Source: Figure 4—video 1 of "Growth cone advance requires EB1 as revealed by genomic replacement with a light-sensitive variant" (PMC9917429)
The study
The authors edit the genome of human induced pluripotent stem cells so that EB1, a protein that binds growing microtubule plus ends and recruits other proteins there, is replaced by a light-sensitive version (π-EB1) whose two halves come apart in blue light. The stem cells are turned into cortical neurons (i3Neurons), and the authors test what EB1 does in developing neurites and growth cones.

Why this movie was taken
It compares neurites over minutes, first in the dark and then in blue light covering the entire growth cone and adjacent neurite. Top panel: control i3Neuron. Bottom panel: π-EB1 EB3-/- i3Neuron, which also lacks the related protein EB3. Microtubules are labelled with 4–610 CP-CTX, a fluorescent taxane derivative used at very low concentration, and appear dark on a light background. A label reads "Dark" or "Light"; the printed clock runs from 0 to 25 min. Scale bar 5 µm.

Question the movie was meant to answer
Does blue light change the position, length or shape of the neurite and its growth cone, and does the response differ between control and π-EB1 EB3-/- neurons?

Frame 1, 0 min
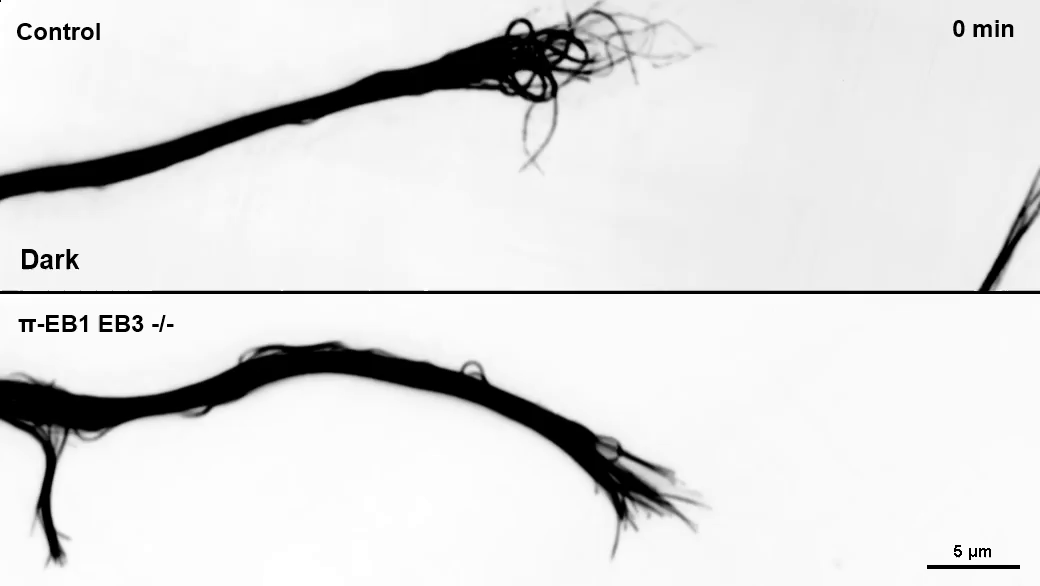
Each of these developing neurites is built around a tight bundle of microtubules, which stiffens the shaft, carries motor-driven transport and feeds into the growth cone, where the bundle loosens. There, single microtubules explore the actin-rich periphery by growing and shrinking at their plus ends. From other work, EB1 rides on growing ends and recruits partners that regulate growth and link microtubules to actin and the cell cortex. Blue light should split π-EB1, leaving its microtubule-binding half without the half that recruits partners; with EB3 gone, that relative cannot compensate. The control tests for effects of light itself.

Now both neurons are in the dark, so π-EB1 should be intact. In the control, the shaft bundle opens into a growth cone whose microtubules curl into several loops, while thin single ones reach ahead. Looped arrays are linked to paused growth cones in other neurons, but one frame cannot show whether this one is paused. The π-EB1 EB3-/- neurite ends in a fan of straighter microtubules, has small loops bulging from its shaft, and sends a bundle into a side branch. Thus the mutant can hold an organised, splayed array before illumination. The taxane reports microtubules only, so the growth cone's membrane edge and actin are unseen.

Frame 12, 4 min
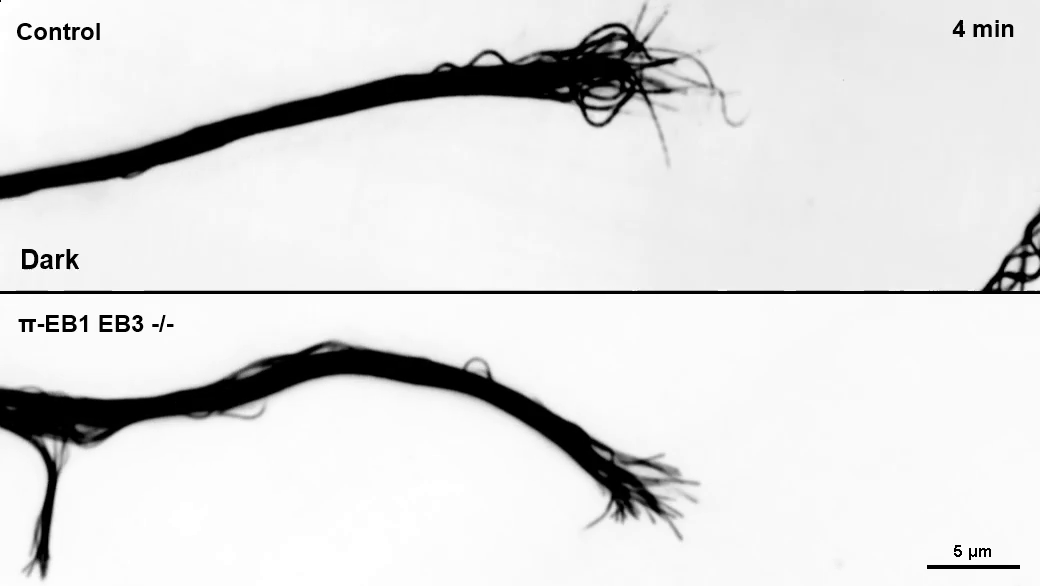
The control growth cone is advancing in the dark, converting splayed microtubules into new shaft as it goes. Its looped zone moves about 4 µm forward in 4 min, and the dense bundle extends behind it into territory where the microtubules had been spread apart. Single microtubules ahead are replaced or redirected from minute to minute, while a curved one below the cone bends into a loop that is drawn in toward the array. Growth against the cell edge and actin retrograde flow could both bend them; bundling proteins and motors probably gather them into the shaft. Looping therefore does not mark a paused cone here.

The π-EB1 EB3-/- neurite remains dynamic without net advance: its fan changes shape, but its leading ends stay in about the same place, and a small shaft loop persists. Its side branch lengthens by less than 1 µm. This near-stationary baseline precedes blue light, so only a clear departure from it, such as retraction, would point to π-EB1 splitting.

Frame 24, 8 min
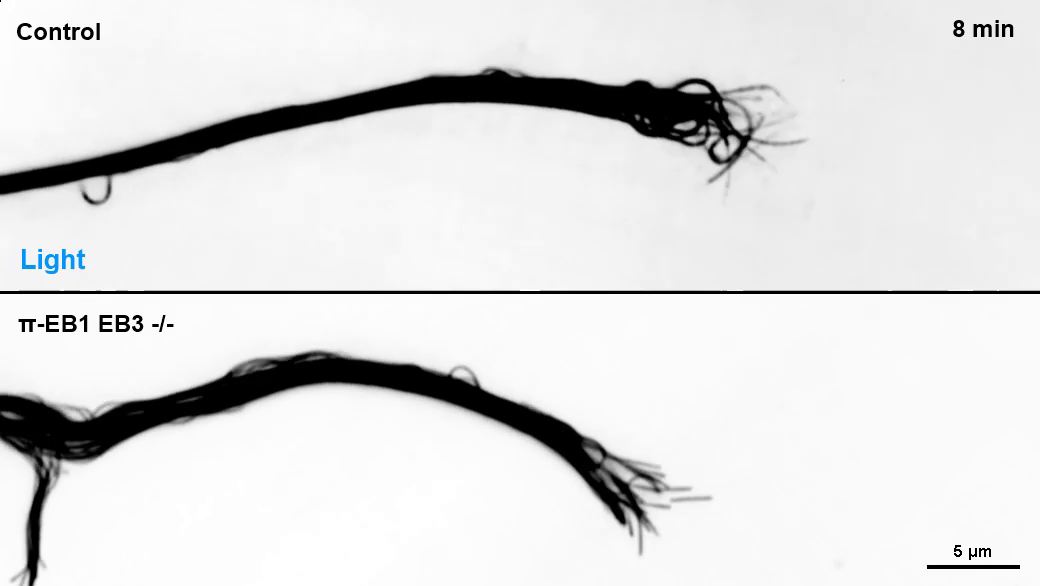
Blue light is now on, labelled from the 5 min image, so π-EB1 should be splitting, and the two neurons have begun to diverge. Both arrays are nearly identical at 4 and 5 min, so the changes belong to the last three minutes. The control keeps advancing: its looped zone moves about 5 µm forward, no slower than in the dark, so light itself is not stopping this growth cone. A hooked microtubule ahead of the cone stays nearly in place and tightens into a loop as the array moves up to it, while shaft forms behind. A neighbouring control-panel neurite at the field's edge, already loosening into loops in the dark, is gone by 6 min; whether it retracted or left the view is unknown.

The π-EB1 EB3-/- neurite shows early signs of pulling back. Its fan loses a curved microtubule on one flank, the fan base and the persistent shaft loop shift rearward by about 0.7 µm, more than they wandered in the dark, and the shaft near the side branch sags and loosens into separate strands by 6 min. Shaft microtubules are probably buckling under actomyosin tension as their anchorage at the tip weakens, though one small step could still be chance. A short, straight microtubule appears ahead of the fan by 7 min, apparently detached, so growth or transport there has not simply ceased.

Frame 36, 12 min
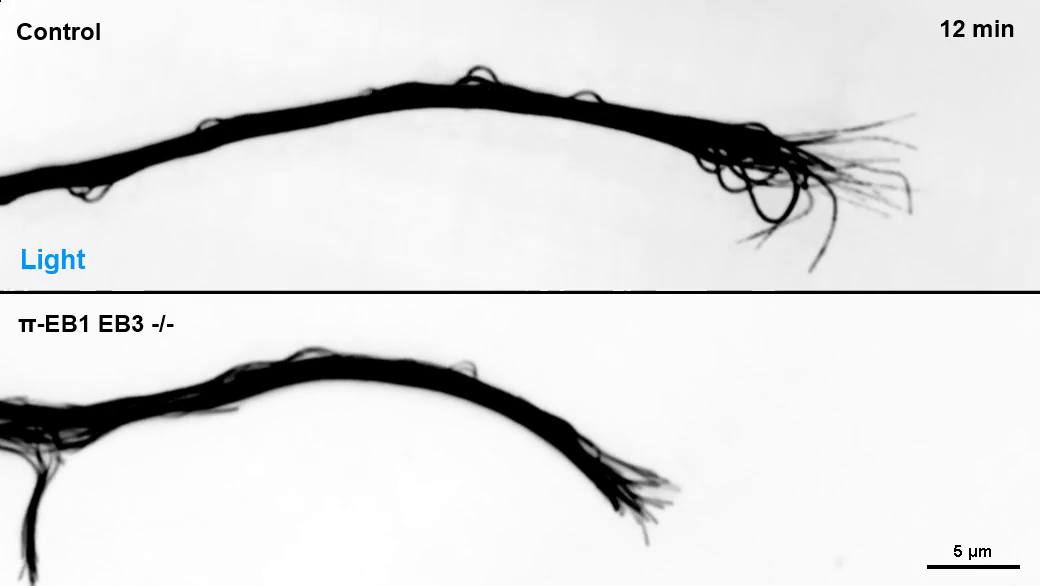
The control growth cone keeps advancing under blue light and reorganises as it goes. Its compact looped cap opens into a forward fan whose tips reach about 6 µm beyond their earlier limit, while loops trail along one flank and one widens into a large arc. Microtubule growth and forward transport are probably outpacing actin retrograde flow along the leading axis, whereas flank microtubules still bend backward. Small arcs bulging from the shaft are probably microtubules under compression.

The π-EB1 EB3-/- neurite fails to extend. The short microtubule ahead of its fan, about 2 µm long, apparently travels back at constant length, overlapping the leading strands by 9 min and lying deeper among the splayed ends by 10 min. So the foremost microtubule's reach falls by 1–2 µm here through rearward transport, probably actin retrograde flow, and not by visible depolymerisation. The fan also becomes shorter and more compact, where catastrophe and sliding look alike. The sag near the side branch straightens, but the shaft loop and fan base do not regain the small distance lost since the light came on, so that shift was more than a passing fluctuation, though no further retraction follows. Because this neurite was already near-stationary in the dark, the stall alone cannot be blamed on light.

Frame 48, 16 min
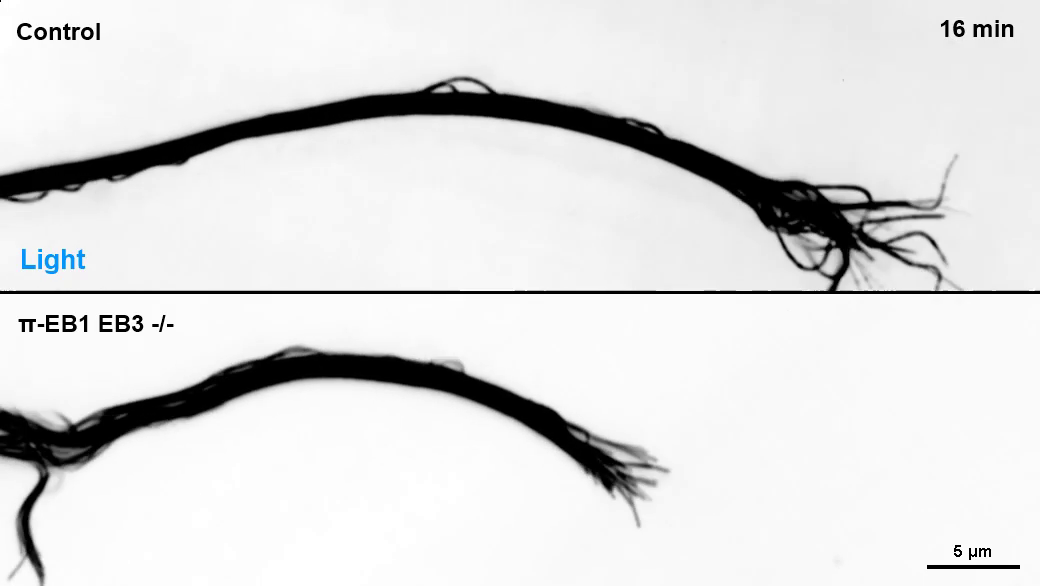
The control growth cone keeps extending under blue light and now steers. Its looped array moves about 4 µm along a path curving toward the flank where the loops lie, while its foremost tips gain only about 2 µm, so the splayed zone shortens as shaft forms behind. Several leading microtubules hook near their tips, probably bent by actin flow or the cell edge, and flank loops merge into a thicker bundle that may bias the turn. Part of that flank now runs out of the field.

The π-EB1 EB3-/- neurite nearly holds still until about 15 min, then slips back. Over the last minute its fan, small shaft loop and neighbouring arc all shift rearward by about 0.4–0.7 µm, the shaft near the branch kinks, and the side branch bows. The fan keeps its spread, which favours rearward movement of the whole array over tip depolymerisation alone. Actomyosin tension is probably pulling it back as tip anchorage weakens. This slip resembles the one soon after light onset in size and in the kink near the branch. Because the earlier distance was never regained, the two add up, which makes retraction in steps a better reading than fluctuation, though this second step is still brief.

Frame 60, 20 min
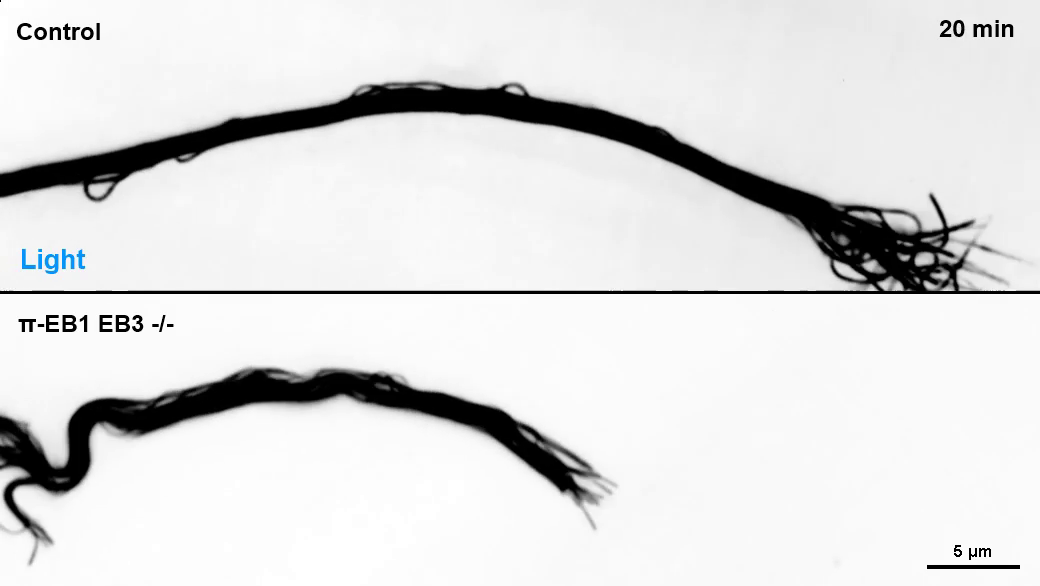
The π-EB1 EB3-/- neurite is now clearly retracting, and its rate rises to more than 1 µm per minute. Its fan tips and the small shaft loop move back together by about 3 µm, most of it after 17 min, while the shaft near the side branch folds into a deep S-bend and the branch curls into a hook. The shaft's length measured along its curves stays near 36 µm while its straight-line reach falls by about 2 µm, so its microtubules are mostly being pulled back and buckled, not depolymerised. In other neurons, axons retract when dynein-driven forces no longer resist myosin II (PMC4491617), and depleting the plus-end protein XMAP215 causes retraction that myosin II inhibition prevents (PMC3907036). Loss of plus-end partners probably weakens tip support here too, though actin and adhesion are unseen. The fan also narrows, so some tip loss may contribute. The slip at 16 min has thus grown into sustained retraction.

The control, under the same light, advances about 3 µm, with new shaft forming behind its looped array. Small loops along its shaft suggest local compression too, but the main bundle does not fold, so light alone does not cause retraction of this neurite.

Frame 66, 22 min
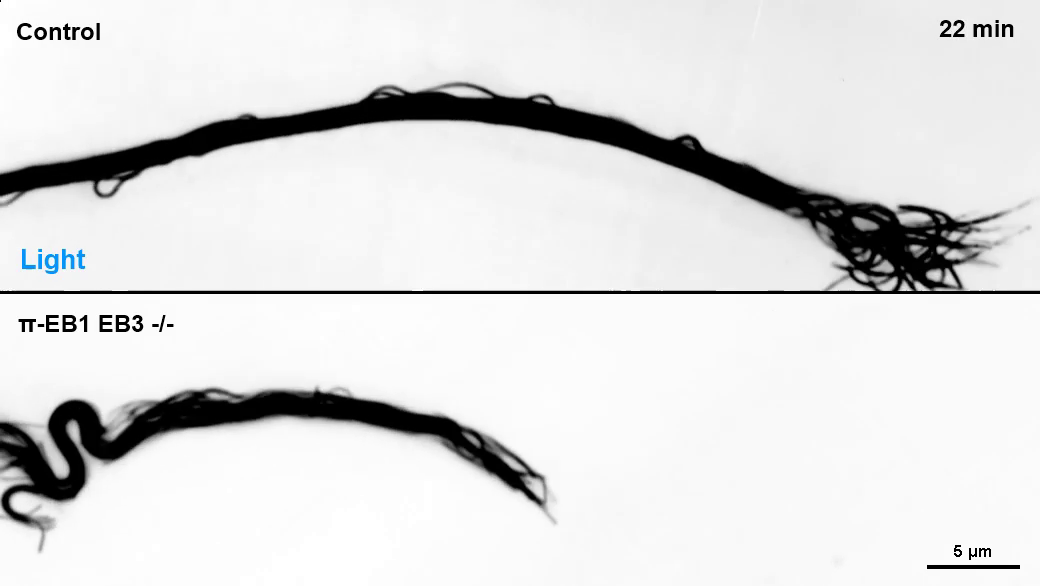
The π-EB1 EB3-/- neurite keeps retracting and is still speeding up: its tip withdraws another 3 µm or so in 2 min, more in the second minute. The shaft's small loop moves back almost as far, so the distal bundle is sliding rearward nearly as a unit. The excess shaft folds into a tighter serpentine near the side branch, while the bundle beyond straightens, consistent with tension gathering slack there. The fan collapses into a few converging strands, one sharply bent between neighbours. With fewer splayed plus ends, the tip probably has less purchase against contraction, though collapse could also be a consequence of retraction.

The control does not retract, but its advance slows. Loops on its distal shaft travel forward about 1.5 µm while the start of the splayed zone stays nearly in place. Microtubules are probably being transported or pushed into an array that coils more tightly. Its leading microtubules swing away from the earlier turn, although part of the cone lies outside the field.

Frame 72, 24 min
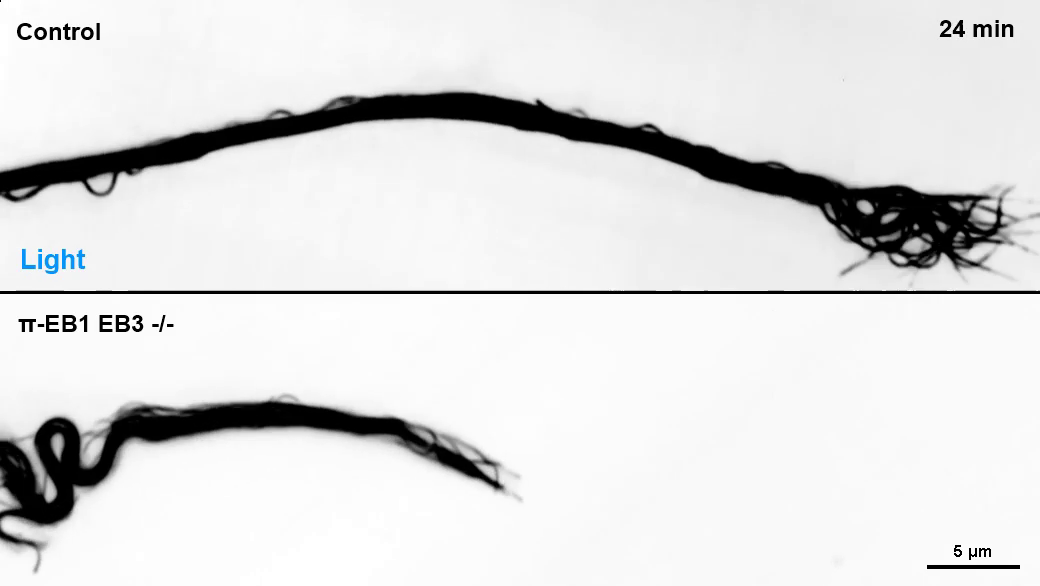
The π-EB1 EB3-/- neurite retracts in a burst, then pauses under continuing blue light. Its tip slips back about 2 µm by 23 min, with the fan base and small shaft loop moving slightly farther, and then all three stay almost in place. The acceleration has therefore ended, at least for now. Slack first adds a kink just beyond the serpentine; by 24 min that kink smooths out and the folds pack closer, so the bundle is still relaxing mechanically. Either contraction has eased or the crowded folds and remaining adhesions now resist it; the taxane cannot distinguish these. A few thin microtubules still diverge at the tip, but they regain no ground.

The control keeps extending: its shaft lengthens by 1–1.5 µm as loosened strands at the growth cone's neck are gathered into a compact bundle. Its array swings away from the earlier turn and opens, with one flank straightening into a forward bundle. Looping and slowing were thus compatible with renewed outgrowth, and light alone still causes no retraction.

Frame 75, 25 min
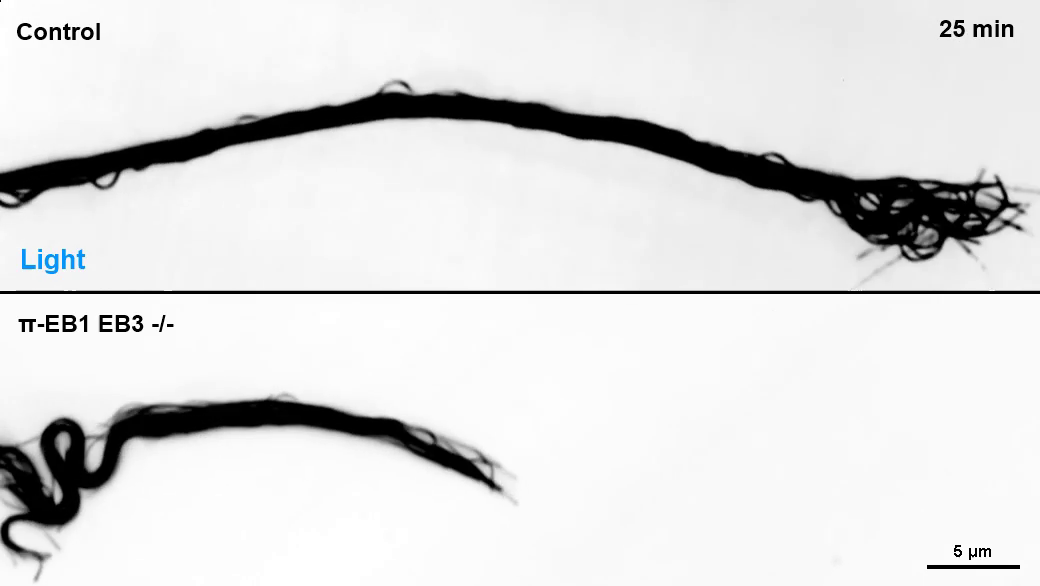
The π-EB1 EB3-/- neurite remains paused for a second minute, having pulled back roughly 9 µm since about 15 min without regaining ground. Its tip and small shaft loop barely move, while the serpentine shifts slightly and the side branch bows into a wider hook. Stored slack is probably still relaxing even though net rearward movement has stopped. The persistent folds show that much of the bundle was displaced and buckled, not lost.

The control growth cone reorganises with little net advance. Strands at its neck draw closer to the shaft, its leading microtubules bend more sharply, and a thin one extends about 3 µm outward from the looped flank, so dynamic ends still explore the periphery.

Under the same light, the control extended while the mutant retracted after several minutes' delay. That fits a slow loss of tip support following π-EB1 splitting, but one neurite per genotype, without actin or adhesion labels, cannot establish the mechanism.

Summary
A developing neurite extends when its growth cone converts splayed, exploring microtubules into bundled shaft, working against actin flow and contractile tension. In the dark (0–4 min), the control cone advanced with a looped microtubule array, while the π-EB1 EB3-/- neurite remodelled its straighter fan without net advance. Blue light is labelled from the 5 min image. The control kept building shaft and turned by 16 min. Its looped array slowed near 22 min and reopened, and the start of the splayed zone ended about 19 µm further forward at 25 min.

The mutant's fan base and shaft loop slipped back about 0.7 µm within three minutes of light and did not recover; the fan then shortened but nearly held its place until about 15 min. It then retracted, fastest around 20–23 min, and paused at 24–25 min after losing about 9 µm more. The small shaft loop moved back as far as the tip, while the shaft beside the side branch folded into a serpentine. Up to 22 min the shaft's length along its curves stayed at about 35–37 µm, so the bundle mostly slid back and buckled. Actomyosin tension probably overcame weakened tip support, but neither force nor adhesion was seen.

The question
Yes, for these two neurons; the movie answers the question partly. Under the same light, the control lengthened (8, 16 and 25 min), so light alone did not cause its retraction. The π-EB1 EB3-/- neurite shortened in reach, slightly at first and strongly only after about 10 min of light (16, 22 and 25 min). Its shaft folded, and its fan narrowed into a few converging strands. The comparison of 0 with 8 min matters, because this neurite was already near-stationary in the dark, so its failure to extend cannot be blamed on light. Retraction fits π-EB1 splitting, and a second pair in the study's Figure 2—video 2 shows the same divergence, with mutant microtubules withdrawing several µm within about 6 min of light. Still, this movie has one neurite per genotype, a short dark baseline and no return to darkness, and a neighbouring control-panel neurite is lost from view between 5 and 6 min for unknown reasons, so spontaneous retraction remains possible. The membrane outline is unlabelled.

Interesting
1. The mutant shaft folds beside its side branch while the distal bundle slides back almost intact (22, 25 min). The branch may anchor the shaft, or bundling may be weaker there. The folding is certain; the cause is a guess. Photobleached marks on the microtubules, adhesion labelling, and comparison with unbranched neurites would test it.

2. A small early slip is followed by a hold, then retraction that accelerates and pauses. π-EB1 halves separate within about a second in the study's Figure 2—video 1, so the delay must lie downstream: perhaps gradual loss of tip support past a mechanical threshold, then resistance from folds or adhesions. The study's Figure 3—video 1 reports actin retrograde flow as insensitive to splitting over minutes, which favours lost resistance over a stronger pull. Depleting another plus-end protein, XMAP215, also causes retraction that myosin II inhibition prevents (PMC3907036). Confidence in the timing is high; in the threshold, low. Repeated light onsets, myosin II inhibition and force measurement could test it.

3. The control advances with heavily looped microtubules, whereas the mutant fan is straighter even in the dark; the pair in Figure 2—video 2 differs in the same way. Loops, linked elsewhere to pausing (PMC4485311), may here reflect vigorous growth against actin flow, and EB3 loss or the π-EB1 edit may alter this. With two cells of each, confidence is low. Scoring loops against growth rate, with EB3-/- and π-EB1-only controls, would help.

